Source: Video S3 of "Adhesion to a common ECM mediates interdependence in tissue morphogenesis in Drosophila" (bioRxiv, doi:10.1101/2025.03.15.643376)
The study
The authors film living Drosophila embryos during dorsal closure, when two lateral epidermal sheets stretch to fuse at the dorsal midline. Over the same stages the dorsal trunks, the two main tubes of the tracheal (respiratory) system, shift from lateral to dorsal. The authors ask how the two tissues relate to each other.

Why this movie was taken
To look at the tracheal trunk cells in the whole embryo. No perturbation is mentioned for this movie. The tracheal system carries a membrane-bound infrared fluorescent protein (CD4::mIFP, driven by btl-gal4), shown in white on black; the epidermis is not labelled. Thin dorsal branches grow from the trunks towards the dorsal midline, and other branches extend ventrally. Imaging was by MuVi-SPIM light-sheet microscopy; the methods give 2 min per frame and a 1.5 µm z-step. The file opens with a title card; the last frame shows one panel stamped 60 min. Orientation is not labelled. Scale bar 50 µm.

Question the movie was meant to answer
What shapes and surface activity do the dorsal trunk cells show over this period, and where along the trunk?

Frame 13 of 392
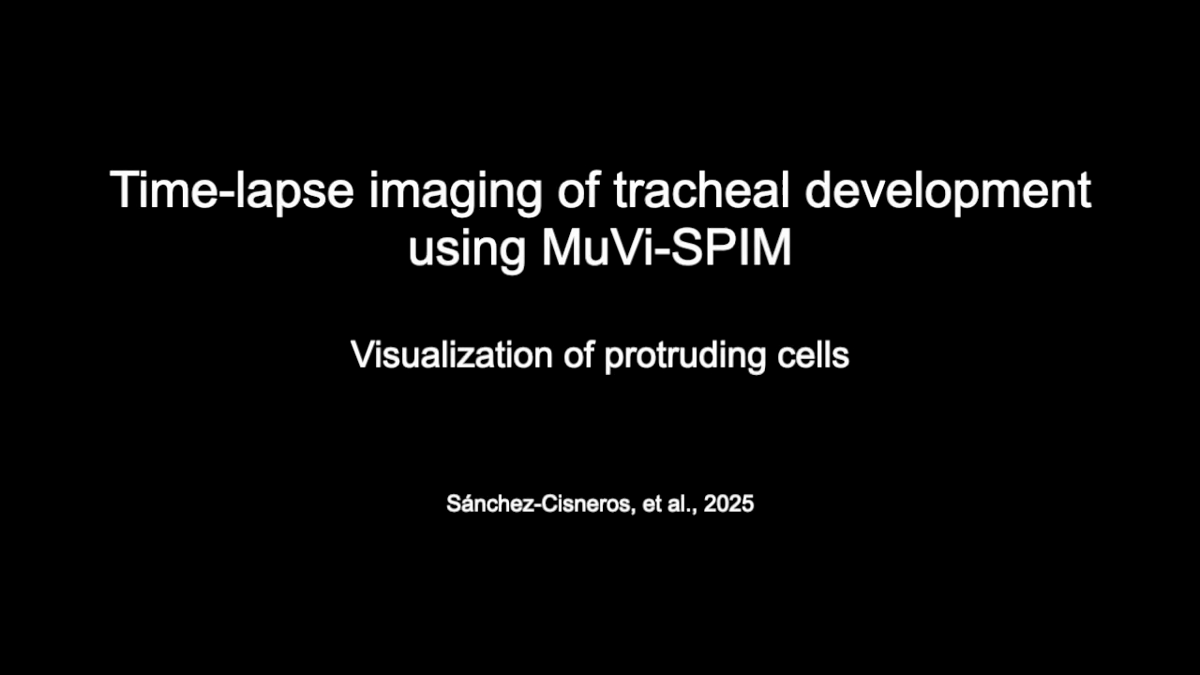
The Drosophila trachea is an epithelial tube network that will carry air to the larval tissues. In each embryo, separate segmental groups of tracheal cells migrate under FGF (Branchless) signalling through the Breathless receptor, then fuse into two continuous dorsal trunks. From earlier work, tip cells leading the thin dorsal branches extend filopodia and pull the stalk cells behind them, whereas trunk cells are usually described as a cohesive multicellular tube, with apical membrane around the lumen and basal membrane facing the surrounding tissue.

During dorsal closure the lateral epidermis stretches over the amnioserosa towards the dorsal midline, while the trunks shift dorsally beneath it. The trunks could be carried by the epidermis, pulled by their dorsal branches, or could crawl using protrusions of their own; these may also combine. CD4::mIFP outlines tracheal membranes, so it should show whether trunk cells extend basal protrusions, and on which side and in which segments. With the epidermis unlabelled, any contact between the two tissues will have to be inferred.

No embryo is visible yet: this is the title card, so the state of the trunks is unknown. Its words "protruding cells" announce the authors' interest but are not evidence of protrusion.

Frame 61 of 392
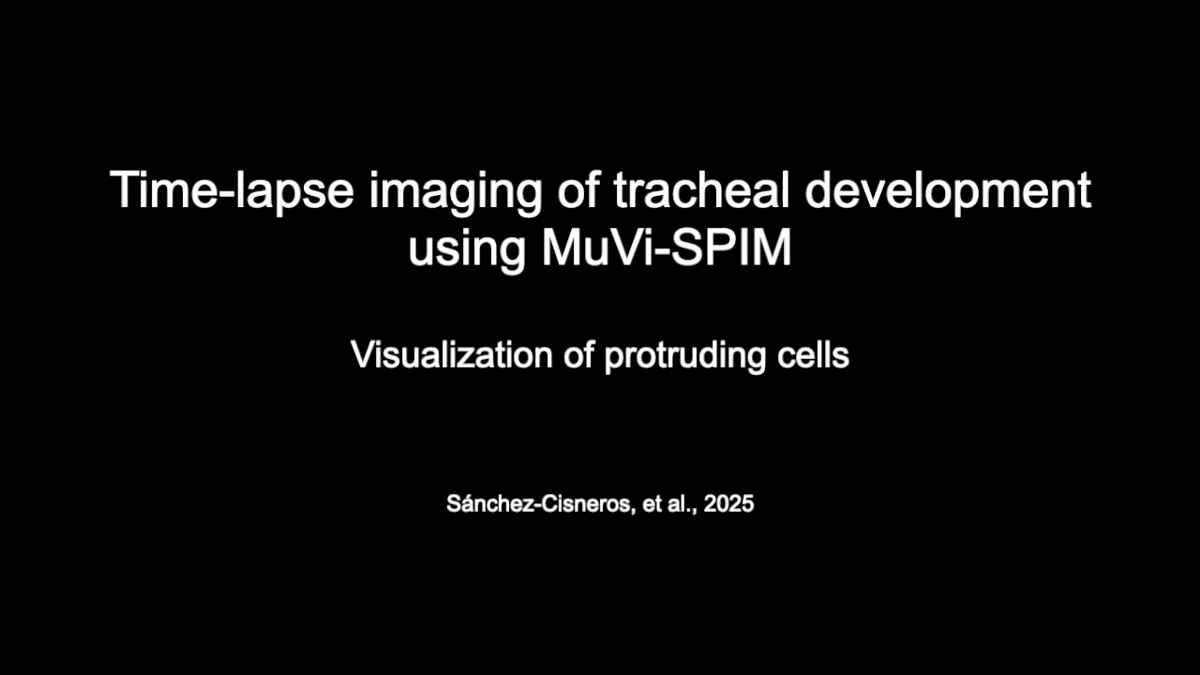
The embryo has still not appeared: the title card holds throughout this interval, so it says nothing about the trunk cells, and no developmental time should be counted against these frames. How the trunks move dorsally, whether carried, pulled or crawling, remains as open as before.

When the tracheal cells come into view, the useful test will be where their membrane extends. Protrusions confined to the tips of the dorsal branches would fit the known leading-cell behaviour, whereas extensions from the trunk cells themselves, especially on the side facing the dorsal midline, would suggest that the trunk takes an active part. With time points a minute or more apart, short-lived filopodia could appear and vanish unseen, so only longer-lasting or repeated extensions will be easy to follow.

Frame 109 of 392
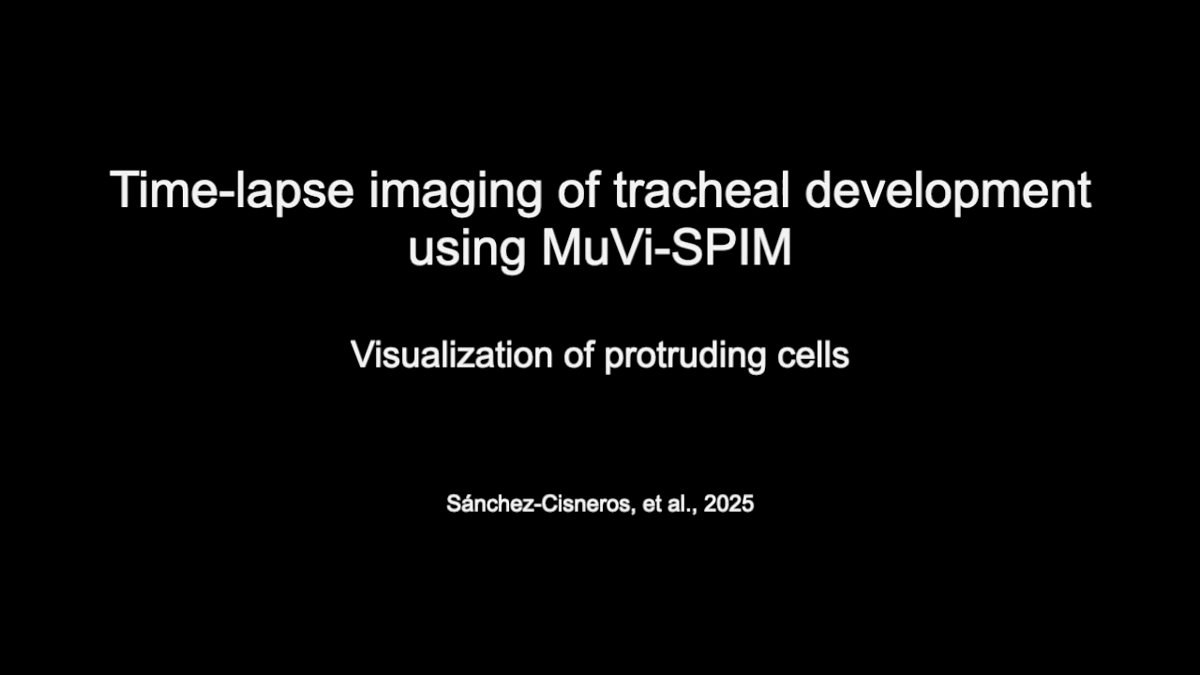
The trachea has still not come into view: the title card persists, only slightly dimmer, probably the start of a fade into the recording. Nothing can yet be said about the shape or surface activity of the trunk cells, and no developmental time has passed in these frames.

When the embryo appears, the first time point will matter as a baseline. If the trunk cells already carry extensions, protrusion began before this recording and its onset cannot be dated here; if the trunk surface starts smooth, the movie could catch the switch. Even then, protrusions facing the dorsal midline would show only that the trunk cells are active there. Whether they pull the trunk, or simply hold on to a moving epidermis, could not be settled with the epidermis unlabelled and nothing perturbed.

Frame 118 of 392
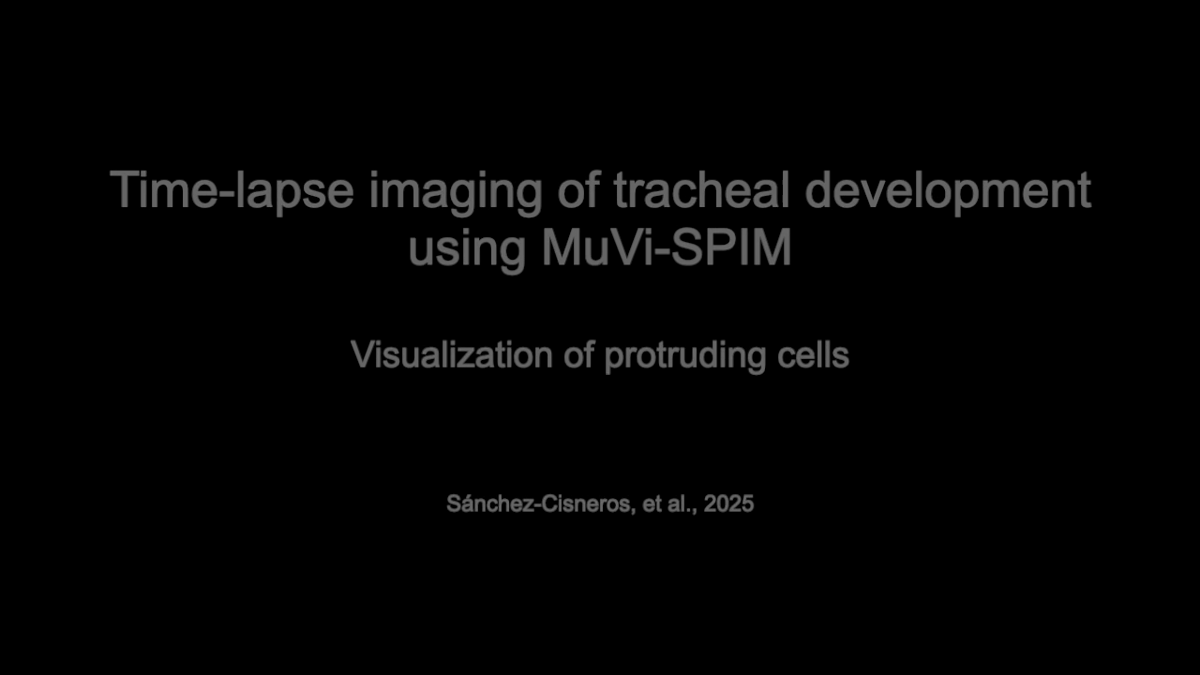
The tracheal cells are still out of view: only the title card is present, now fading steadily, which supports the earlier guess that the recording is about to begin. The fade is an editing transition, not a loss of CD4::mIFP signal, so the trunk cells' shape and activity remain unknown and the developmental clock has not started.

One caution applies once the trunks appear. CD4::mIFP labels the membrane of every btl-expressing cell, so an extension beside the trunk could belong to a trunk cell or to the base of a dorsal branch. Branches should arise about once per segment and persist as stalks with cell bodies along them. A trunk-cell protrusion should instead rise from the basal face of a cell in the tube wall; it could lie between branch bases or right beside one, so position alone will not tell them apart.

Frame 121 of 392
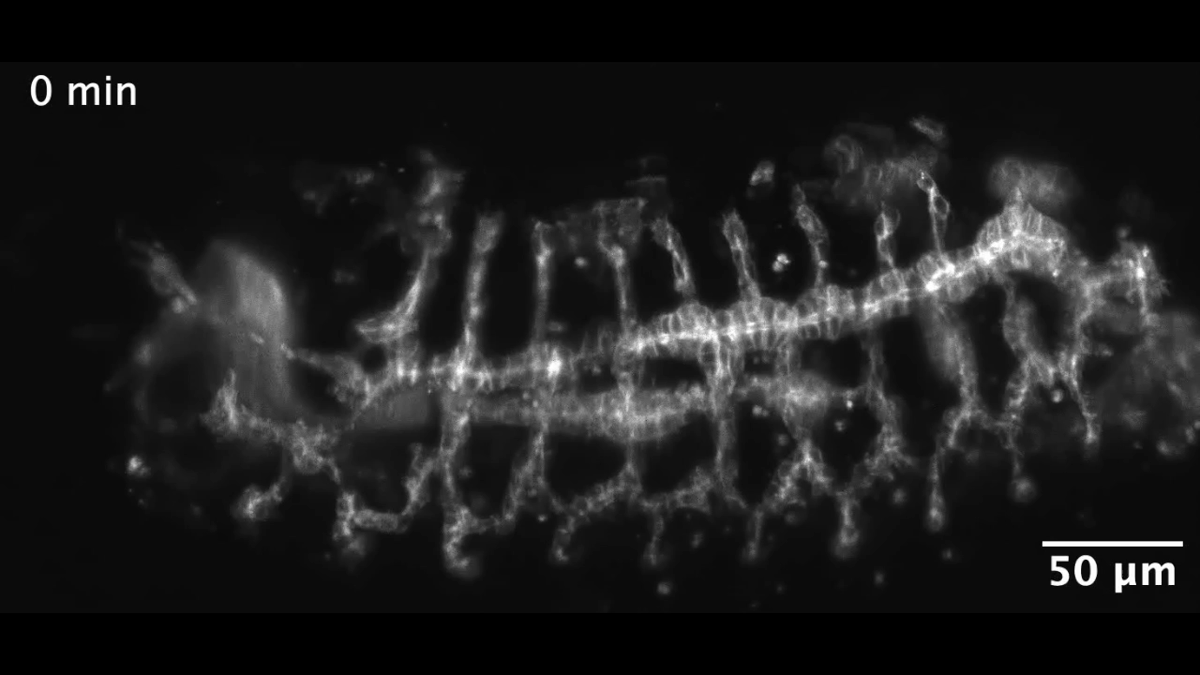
The tracheal system has already been assembled into a continuous dorsal trunk when the recording starts at 0 min, so segmental fusion is largely complete. Membrane-bound CD4::mIFP concentrates along the trunk's core, most likely the closely packed apical membranes around a narrow lumen, while side walls radiate outward and show cells arranged as a tube epithelium. Thin dorsal branches rise about once per segment, with cell bodies spaced along slender stalks, as expected of cells drawn out behind a leading tip. Ventrally, branches join into a partly connected lateral network.

The trunk cells are not uniform: in the probable posterior half they look taller and their outer surface is scalloped, with a peaked group at the bend near that end. The peak could be a branch base or cells reaching dorsally. Long filopodia are not clear on the trunk between branches at this scale, so this is the baseline; one time point cannot show activity or movement.

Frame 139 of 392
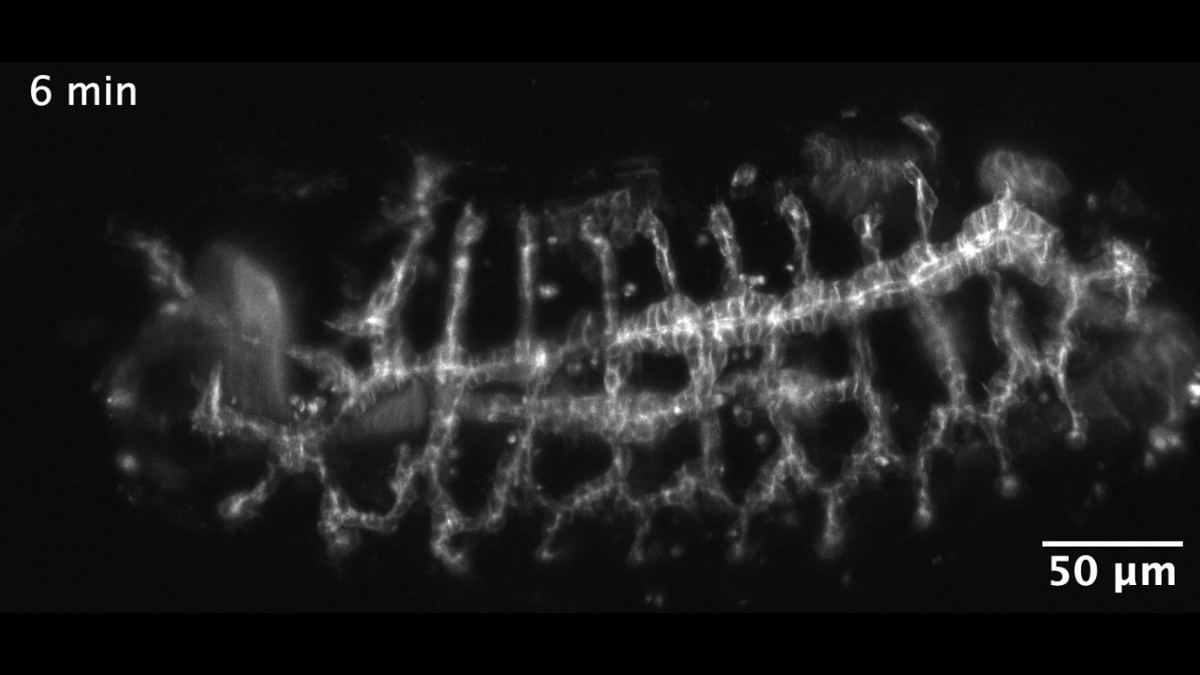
The trunk cells keep the same architecture over these 6 min, but the trunk has already begun to move dorsally. They stay columnar around the narrow apical core, with a scalloped basal surface in the probable posterior half and a peaked group at the bend, and no long extension appears between branches. Trunk, dorsal branches and ventral branches drift together by about 5 µm toward the probable anterior, which suggests that the whole embryo or its inner tissues moved. On top of that shared drift the trunk core rises about 2 µm and most dorsal branch tips 2–4 µm, while ventral branch tips stay almost level. The trunk does not close on the branch tips, so the branches are not shortening as it rises.

The liveliest cells are in the dorsal branches, where tips show fine, changing fringes and some terminal cell bodies look rounder, consistent with tip-cell motility. Small bright bodies also travel between branches within minutes, and some reach the trunk. They are probably macrophages carrying labelled debris, and could be mistaken for trunk protrusions.

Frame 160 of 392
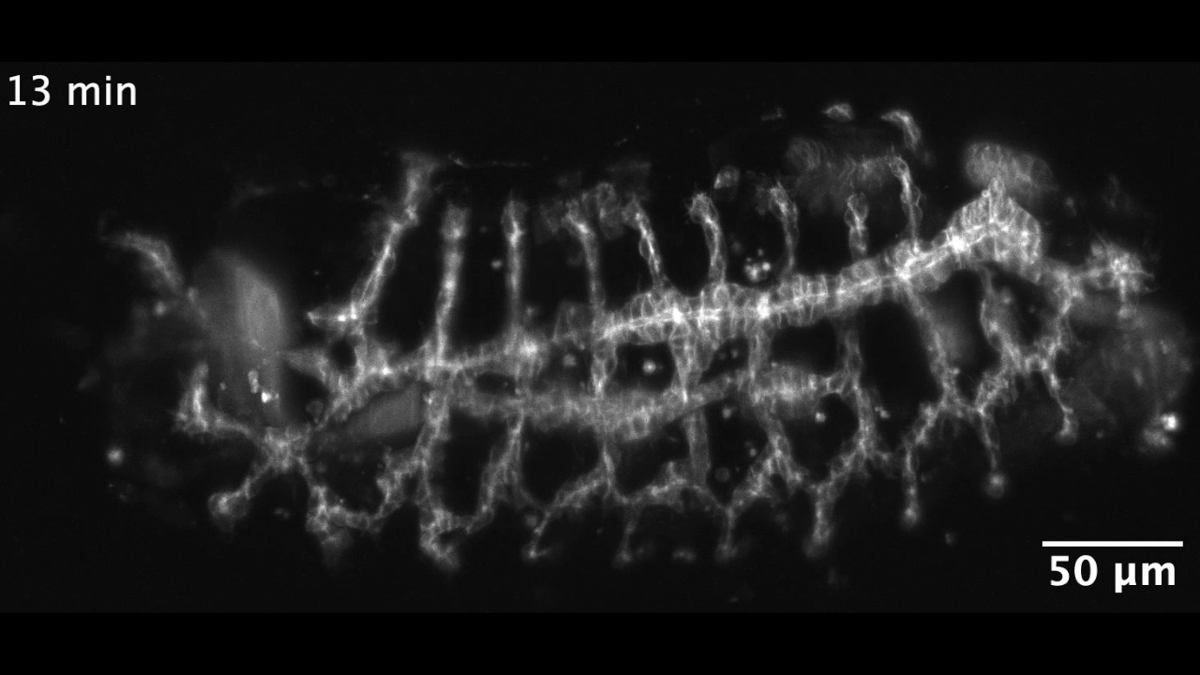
Some dorsal trunk cells now bulge more broadly toward the dorsal midline as the trunk goes on rising. Between the third and fourth dorsal branch bases, a faint rounded outline present at 6 min becomes a group of tall, membrane-bounded domes by 12–13 min, while the ventral face there shows no matching growth. This gradual change suggests broad basal extension, perhaps by active protrusion or by stretching through attachment to tissue above; rotation of the trunk could exaggerate it. Beside the next branch base a fine filament a few micrometres long also stands on the trunk at 12–13 min, so thin protrusions occur too, but briefly.

At the probable posterior bend, the cells already reached dorsally in a narrow point; that peak now broadens into a more triangular cap. Its apex meets, in projection, a paler mass of similar columnar cells, probably the opposite trunk's matching end.

The core and several dorsal branch tips rise by about 2–5 µm while ventral tips barely do, so drift alone is a poor explanation. One small bright body moves toward the trunk, but the domes stay attached and are not such passing bodies.

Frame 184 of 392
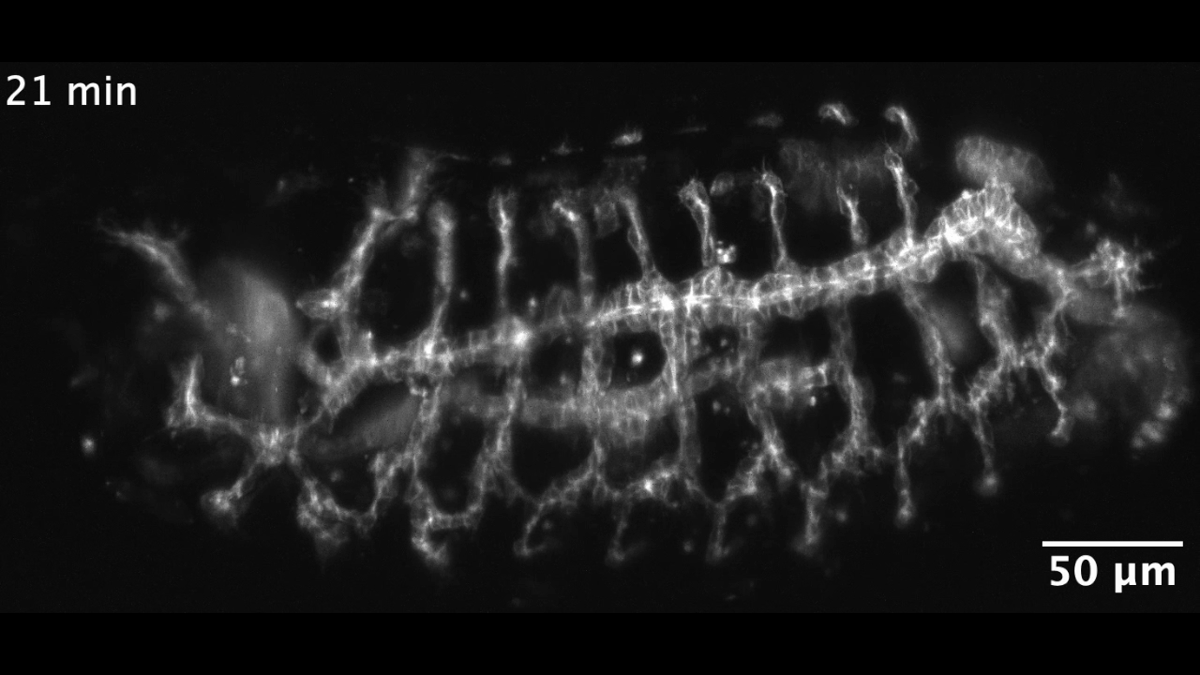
The trunk keeps moving dorsally, and a little faster: through its middle, the bright core rises by roughly 4 µm in 8 min, while most ventral branch tips hold their dorsoventral level, so whole-embryo drift alone would not explain it. Several dorsal branch tips rise too, some by a little more, which fits carriage with the surrounding tissue, pulling by branches, or both.

The mid-trunk domes remain attached and travel with the core, but their tops change from angular to rounded, suggesting broad, remodelling basal extensions. At the probable posterior bend the cap stays triangular, and its small apex still meets the paler mass that is probably the opposite trunk's end. Bright beads appear along the cap's outer surface from about 17 min; they are more likely debris than protrusions.

In the probable anterior trunk, short dorsal projections appear between branches. A beaded string also stands beside the first branch base from 17 to 19 min, then shrinks by 21 min; it could be a thin cellular protrusion or labelled debris. Domes and projections show shape change, but not whether they generate pulling force.

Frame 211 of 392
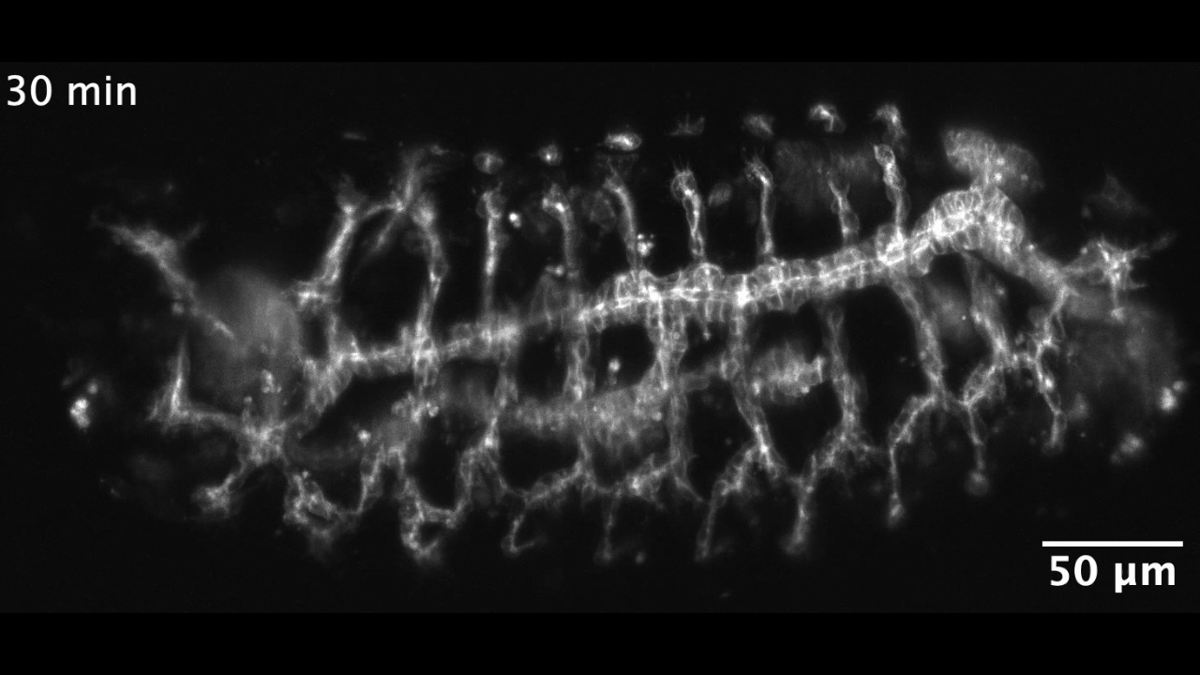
The dorsal trunk keeps moving toward the midline, more slowly, as its cells reshape. Through the middle, its core rises about 2 µm in 9 min. Ventral branch tips slide about 4 µm anteriorly with under 1 µm of dorsal shift, so drift explains only part of the rise. Near-side dorsal branch tips advance slightly further than the core; the branches do not shorten, which argues against simple reeling-in but not against carriage or crawling.

The pale mid-trunk dome cells persist and end taller and more pointed, suggesting a sustained basal extension. Just posterior to them, cells bulge dorsally into rounded lobes. The anterior trunk surface is irregular on both sides, with small ventral scallops, so surface activity is not exclusively dorsal. In stretches of the mid-to-posterior trunk the single apical line now splits into two, as a widening lumen would show it. At the posterior bend, the cells become a rounder columnar cap that gains little height.

Labelled clusters beyond the near-side branch tips now form a clearer segmental row, probably the opposite trunk's branch tips approaching the midline. Bright bodies travelling beside the branches still look like macrophages.

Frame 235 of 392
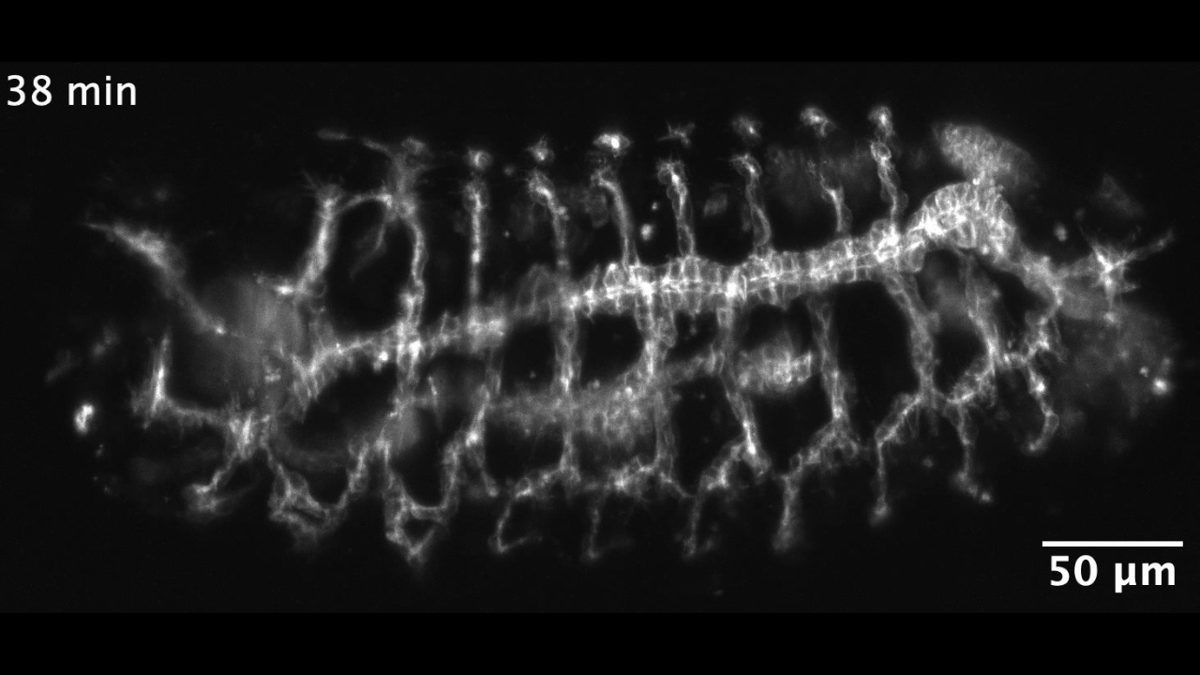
The anterior trunk cells now make the sharper kind of extension that was missing at the start. Between the second and third dorsal branch bases, small rounded cell outlines persist until about 32 min; by 34–35 min they have become narrow points facing the dorsal midline, and at 38 min one forms a triangular peak. They lie between branch bases and move with the trunk, so they are probably basal protrusions of trunk cells rather than new branches. This speed would fit actin-driven extension, though traction on an attached membrane could also sharpen them.

The mid-trunk domes persist, but their tops are rounder, so protrusive shape differs along the trunk. The posterior bend stays a cap of tall columnar cells. The core rises another 2–3 µm while ventral tips mostly slide anteriorly.

The two most anterior dorsal branches also come together: by about 36 min the second branch's tip meets a strand from the first branch's tip, closing an arch above the trunk. This looks like branches joining, though projection cannot prove fusion.

One bright cluster travels about 25–30 µm dorsally to the ventral side of the anterior trunk, at a speed that strengthens the macrophage interpretation.

